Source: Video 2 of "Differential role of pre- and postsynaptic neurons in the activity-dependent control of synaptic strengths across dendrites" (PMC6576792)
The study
The authors use patch-clamp recording and live imaging of hippocampal neurons to examine how the strengths of individual synapses are distributed across incoming axons and dendrites, and how they respond to activity. This movie belongs to the dissociated rat hippocampal cultures (10–14 days in vitro, on astrocytes, room temperature).

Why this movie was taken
To image synaptic vesicle dynamics at single boutons. A patch-clamped presynaptic neuron expresses VGLUT1-pHluorin, a pH-sensitive GFP inside synaptic vesicles that fluoresces more when vesicles open to the outside. Grey contrast appears inverted (darker = more fluorescence). Three labelled panels: left, 40 action potentials (APs) at baseline; middle, 40 APs 20 min after a conditioning stimulation (180 APs at 1 Hz); right, 600 APs. Trains are at 20 Hz (about 2 s for 40 APs, 30 s for 600) and start after 15 images. 40 APs probe the readily releasable pool, 600 APs the total pool. One image per second; no clock or scale bar. Whether the 600-AP train came before or after conditioning is not stated.

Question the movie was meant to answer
Does fluorescence along the axon change with each train, where, when and by how much, and do the three panels differ?

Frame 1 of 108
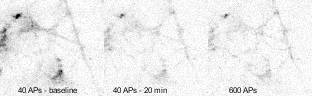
The axon of one glutamatergic hippocampal neuron runs through this field, and its boutons, the swellings that hold clusters of synaptic vesicles, are nearly silent. VGLUT1 loads those vesicles with glutamate using a proton gradient, and the acid lumen (about pH 5.5 in other work) quenches the attached pHluorin. Each action potential should admit calcium through presynaptic channels and fuse some vesicles, exposing pHluorin to neutral medium; endocytosis and re-acidification then quench it again, probably slowly at room temperature. Fluorescence therefore reports exocytosis minus retrieval. Forty APs will sample the readily releasable pool before and 20 min after conditioning, and 600 APs will draw on the total recycling pool.

No train has started, so this is rest. The thin branches are barely above background, with a few faint swellings along them, as expected if most VGLUT1-pHluorin sits in acidic vesicles; the faint outline is probably the small fraction stranded on the surface membrane. The darker clumps away from the thin branches could be surface reporter, neutral compartments or autofluorescence, and only a response to spikes would mark them as boutons. They are strongest in the baseline panel, which may reflect bleaching or focus rather than any synaptic change, so each panel must be judged against its own rest level.

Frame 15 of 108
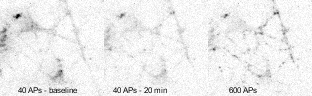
Boutons in the 600-AP recording have begun releasing vesicles. They were still at rest one image earlier, and now dark puncta stand out along the straight branch, around the branch point and on thin collaterals that were barely visible. Calcium entering with each spike has probably fused docked, primed vesicles faster than endocytosis can retrieve them, de-quenching VGLUT1-pHluorin. At 20 Hz, one image interval allows about 20 spikes, so this first rise probably draws mainly on the readily releasable pool. Puncta differ in strength, suggesting that neighbouring boutons release different amounts, though size and reporter content also matter.

The baseline recording remains at rest, while boutons in the 20-min recording rise just above their rest level, about a fifth as far as in the 600-AP recording. Since the trains share a frequency, this probably reflects slightly different start times and says nothing yet about conditioning. The compact upper clump does not brighten with the 600-AP train, so it is probably not a releasing bouton. In the baseline recording the clumps and diffuse signal fade gradually without stimulation, favouring bleaching.

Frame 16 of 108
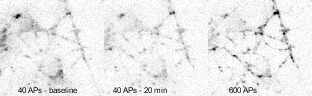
Boutons in both 40-AP recordings are now clearly releasing vesicles, with faint puncta appearing at the branch point, along the straight branch and on the thin collaterals. They largely match the sites already active in the 600-AP recording, so all three trains recruit much the same boutons. Both 40-AP responses are about as large as the 600-AP response one image earlier, which supports a small difference in start time. The 20-min response is slightly ahead of baseline, as expected from its slightly earlier start, so the two are too early to rank.

In the 600-AP recording, fusion still outpaces retrieval: one more second, about 20 more spikes, roughly triples the response. The gain is uneven, largest at the paired boutons of the branch point and smaller on collaterals, consistent with differences in vesicle supply or release probability. The axon between puncta darkens slightly too, perhaps from freshly fused VGLUT1-pHluorin spreading along the membrane, or from unresolved small boutons. Responding puncta also emerge at the base of the lower clump, so part of it contains boutons, whereas the compact upper clump stays unresponsive.

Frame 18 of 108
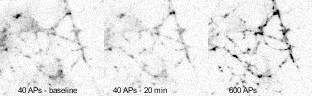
Boutons in the 600-AP recording keep adding fused vesicles to their surface, while those in the two 40-AP recordings have stopped gaining. The 40-AP puncta took their last large step over the previous image, nearly doubling at baseline, and now hold a plateau, which fits two-second trains ending. With no more spikes, calcium entry and fusion should fall, but endocytosis and re-acidification have barely begun to quench VGLUT1-pHluorin. The plateau is the same before and after conditioning, averaged over the field, and the same boutons are strong or weak both times.

The 600-AP response is now about three times that plateau. Extra spikes explain only part of this: one image into its train's clear rise, when at most about 40 spikes had been fired, the signal was already about twice what 40 APs produced. Each spike therefore seems to have exposed more reporter in this recording, through more release per spike or because timing differs from the nominal values; the movie cannot separate these. Since then spiking has probably outlasted the readily releasable pool, and reserve vesicles may be refilling release sites. Smaller boutons on the lower collateral and between the branch points catch up visibly; the darkest boutons partly reach the limit of the display.

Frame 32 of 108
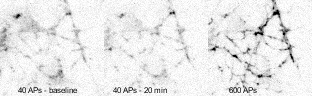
In the 600-AP recording, boutons passed their peak and have begun to lose surface VGLUT1-pHluorin, although the 30-s train should be only a little over halfway through. Signal rose for about six seconds, crested within ten seconds of onset at most sites, and has since slipped by roughly a tenth. Fusion has therefore probably fallen below retrieval as releasable vesicles were used up, with calcium entry, spike failure and bleaching as other contributors.

The thin axon between boutons behaves differently: it rises a second or two later than the boutons and then holds level while they decline. This supports the idea that some freshly fused VGLUT1-pHluorin escapes along the axonal membrane; in related work with another vesicle protein a minor fraction escaped and at least 80% stayed in the bouton (PMC4598626). A small isolated pair of puncta at the lower left has already lost about a quarter of its peak, faster than most sites, perhaps because its vesicle supply is small or its retrieval quick.

In both 40-AP recordings the puncta fade toward rest, as slow retrieval after their trains would produce. About two thirds of the response remains at baseline and nearly four fifths after conditioning, so fading looks slightly slower at 20 min; stronger bleaching in the baseline recording accounts for part of this.

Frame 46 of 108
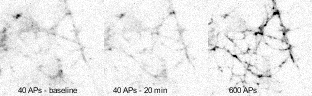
In the 600-AP recording, boutons keep losing exposed VGLUT1-pHluorin through the second half of the train and now hold about four fifths of their peak. The decline continues at about 1% per second and shows no step or change of slope when the train should have ended, a second or two ago. If fusion had still been strong, stopping it should have steepened the fall. Fusion was therefore probably already low, because recycling vesicles ran short, calcium entry weakened or spikes failed; otherwise the train ended earlier in this recording than its nominal timing implies. The loss is general: the straight branch and its side branch fade clearly, and even the branch-point boutons, still partly limited by the display, have slipped. The isolated lower-left pair has lost about half its peak. Thin axon between boutons falls slightly less than the boutons.

In both 40-AP recordings, nearly 30 s after their trains, retrieval and re-acidification have removed more than half of the smaller load. About a third of the response remains at baseline and somewhat under half after conditioning. This lag appears at most boutons, so slower recovery after conditioning is possible, but bleaching is stronger in the baseline recording and each state was sampled only once here.

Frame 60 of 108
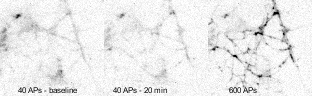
With the 600-AP train over by about 15 s, boutons are in recovery: endocytosis and re-acidification slowly quench the exposed VGLUT1-pHluorin. They hold about two thirds of their peak, after losing only about a seventh of what remained when the train should have ended. The loss keeps the pace it already had during the train. It shows at small puncta on the collaterals, along the straight branch and on its short side branch, and also at the branch-point boutons, where display clipping makes the fall look smaller than it is.

The unresponsive upper clump does not fade over this interval in the same recording, so bleaching alone probably does not explain the loss, although its signal may bleach differently. The axon between boutons remains outlined, suggesting that reporter which spread out has not been fully cleared. Recovery is proportionally slower than after 40 APs, when a fifth to a third was lost over a similar delay; weak boutons that never reached the display limit are slow too. Endocytosis also slowed with larger stimuli in other hippocampal cultures (PMC3728620, PMC4117485).

Both 40-AP recordings keep settling with no renewed release. About a seventh of the response remains at baseline and a quarter after conditioning.

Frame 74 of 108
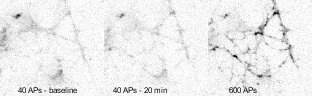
Boutons in the 600-AP recording keep clearing exposed VGLUT1-pHluorin, gradually and with no sudden step, as slow endocytosis and re-acidification would produce; on average they now hold a little over half their peak. The decline is plain at strong sites: boutons along the straight branch have reached half their peak and turn grey, the dark cluster at the upper branch point shrinks at its edges, and the paired boutons at the lower branch point also fade, though more slowly and still dark on the display.

Thin axon stretches between boutons also pale but stay traceable, so reporter on the axonal membrane is probably being retrieved or diluted by diffusion, with some bleaching. About 30 s after this train, roughly seven tenths of the signal present at its expected end remains, against a third to under half at a similar delay after 40 APs. A larger load cleared at a constant fractional rate would not give this difference, so retrieval or re-acidification probably ran near a limit, or some fusion continued after the train.

Both 40-AP recordings approach rest; a small residue persists after conditioning, including the faint lower collateral, without a new response.

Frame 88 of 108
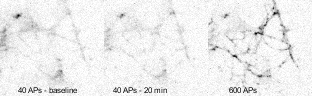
Recovery in the 600-AP recording continues but remains incomplete: about 45 s after the train should have ended, most boutons and axon still hold nearly half the unquenched VGLUT1-pHluorin they had at peak. About a sixth of the remaining signal goes over these 14 s. The loss shows in the thin branches hanging below the lower collateral, which sink toward background, in the bouton at the base of the lower clump, and in the paired boutons at the lower branch point, which look dark but have lost more than a third of their peak.

Recovery differs between boutons. The small isolated pair at the lower left is almost back to rest, while most strong boutons keep their places and approximate rank, so the remaining reporter has not simply evened out along the axon. The isolated pair shows that this axon can clear a small load within the movie. At strong sites, reporter is probably still on bouton membrane or in vesicles not yet re-acidified; these images cannot separate the two. Bleaching may add to the fading, though the unresponsive upper clump barely changes.

Both 40-AP recordings remain close to rest, with no new release; only the 20-min recording keeps a slight residue.

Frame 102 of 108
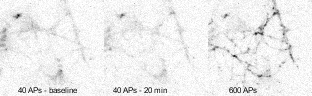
Recovery after the 600-AP train is slow and still incomplete nearly a minute after spiking should have stopped: boutons and axon keep losing unquenched VGLUT1-pHluorin, but on average hold about two fifths of their peak. The paired boutons at the lower branch point continue a steady decline and now show grey as well as black, so even these strong sites retrieve and re-acidify their load at a pace only a little slower than their neighbours. The thin axon between boutons pales in step, consistent with clearance of reporter that had spread out of them. The isolated lower-left pair is essentially at rest, and a few other weak sites are close to it. The unresponsive upper clump barely changes, so bleaching is probably not the main cause, though it may contribute.

In the baseline 40-AP recording, boutons are back at rest or slightly below it, as bleaching would produce. In the 20-min recording, less than a tenth of the response is left, and the faint lower collateral sinks almost into noise. The two responses had matching size, so the lasting difference is this slower return after conditioning, which uneven bleaching makes uncertain.

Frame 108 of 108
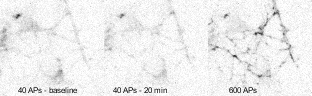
Boutons in the 600-AP recording end the movie still loaded with unquenched VGLUT1-pHluorin, at a little over a third of their peak on average, about a minute after spiking should have stopped. Over these last six seconds the strong boutons along the straight branch, at the branch points and on the lower collateral hold their places and ranks. The loss is too small to follow by eye at one bouton, but averaged over the axon it continues at about 1% per second, so endocytosis and re-acidification are still at work.

Boutons in both 40-AP recordings stay near rest, with no late release. Across the movie, the same axon gave a small, largely reversible response to 40 APs and one over three times larger and far more persistent to 600, consistent with a readily releasable pool that is only part of the recycling supply. The 600-AP signal crested early in the train, and retrieval was already under way, so its peak probably underestimates total fusion. Conditioning left the summed 40-AP response unchanged and the rank of boutons nearly so. Recovery looked somewhat slower after it, and changes at individual boutons cannot be excluded from one trial each.

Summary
VGLUT1-pHluorin is quenched inside acidic vesicles and shines when they fuse, so signal at a bouton reports exocytosis minus endocytosis and re-acidification. The axon was nearly silent for the first 13 s. Boutons in the 600-AP recording responded by 14 s (frame 15), when the 20-min recording had barely begun, and both 40-AP recordings were clearly responding one second later, at largely the same sites. The 40-AP responses reached their plateau by 16 s (frame 17), as two-second trains should end, and faded over tens of seconds. At 45 s (frame 46) about a third remained at baseline and somewhat under half after conditioning.

During 600 APs, boutons rose steeply, crested at about 20–24 s (frames 21–25) and then declined at roughly 1% per second, with no visible break when the train should have ended near 44 s. Signal between boutons rose slightly later and held longer. About four fifths of the peak remained at frame 46 and a little over a third at 107 s.

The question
Largely answered for this axon. Fluorescence rises with every train, at discrete boutons on the straight branch, branch points and collaterals, starting at frames 15–16. The 600-AP response peaks at over three times the 40-AP plateau and outlasts the movie. Its first two seconds already exceed the whole 40-AP response about twofold, so spike number alone does not explain the difference. The two 40-AP responses match in total size (within a few percent over 47 sites) and in which boutons are strong, so there is no evidence of overall potentiation or depression. Recovery is slower at 20 min at most boutons, but bleaching is stronger at baseline, and one axon with one trial per state cannot establish an effect. Unresponsive clumps are dimmest in the 600-AP panel, hinting that it was recorded last.

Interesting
1. Axon between boutons fills in during 600 APs, lagging the boutons by a second or two and holding level while they decline. Fused VGLUT1-pHluorin may escape along the membrane, as a minor fraction of another vesicle protein does (PMC4598626), although small unresolved boutons could contribute. Moderately sure. Test: photobleach an inter-bouton stretch and follow refilling, or quench surface reporter with acid.

2. The 600-AP signal declines from early in the expected train, at strong and weak boutons alike, and the expected end leaves no mark. Vesicle supply may run out, calcium entry or spikes may fail, or the timing may differ from nominal. The decline is clear; its cause is open. Test: block re-acidification with bafilomycin to isolate fusion, and record spikes and presynaptic calcium.

3. Recovery is proportionally slower after 600 APs: about 70% of the end-of-train signal remains at 30 s, against a third to under half after 40 APs. Weak, unclipped boutons show it too, so load at a constant fractional rate is not enough; endocytosis slows with spike number in other hippocampal cultures (PMC3728620). Yet an isolated lower-left pair returns almost to rest, so clearance varies along the axon. Fairly sure. Test: graded trains with brief acid pulses to separate surface reporter from unacidified vesicles.

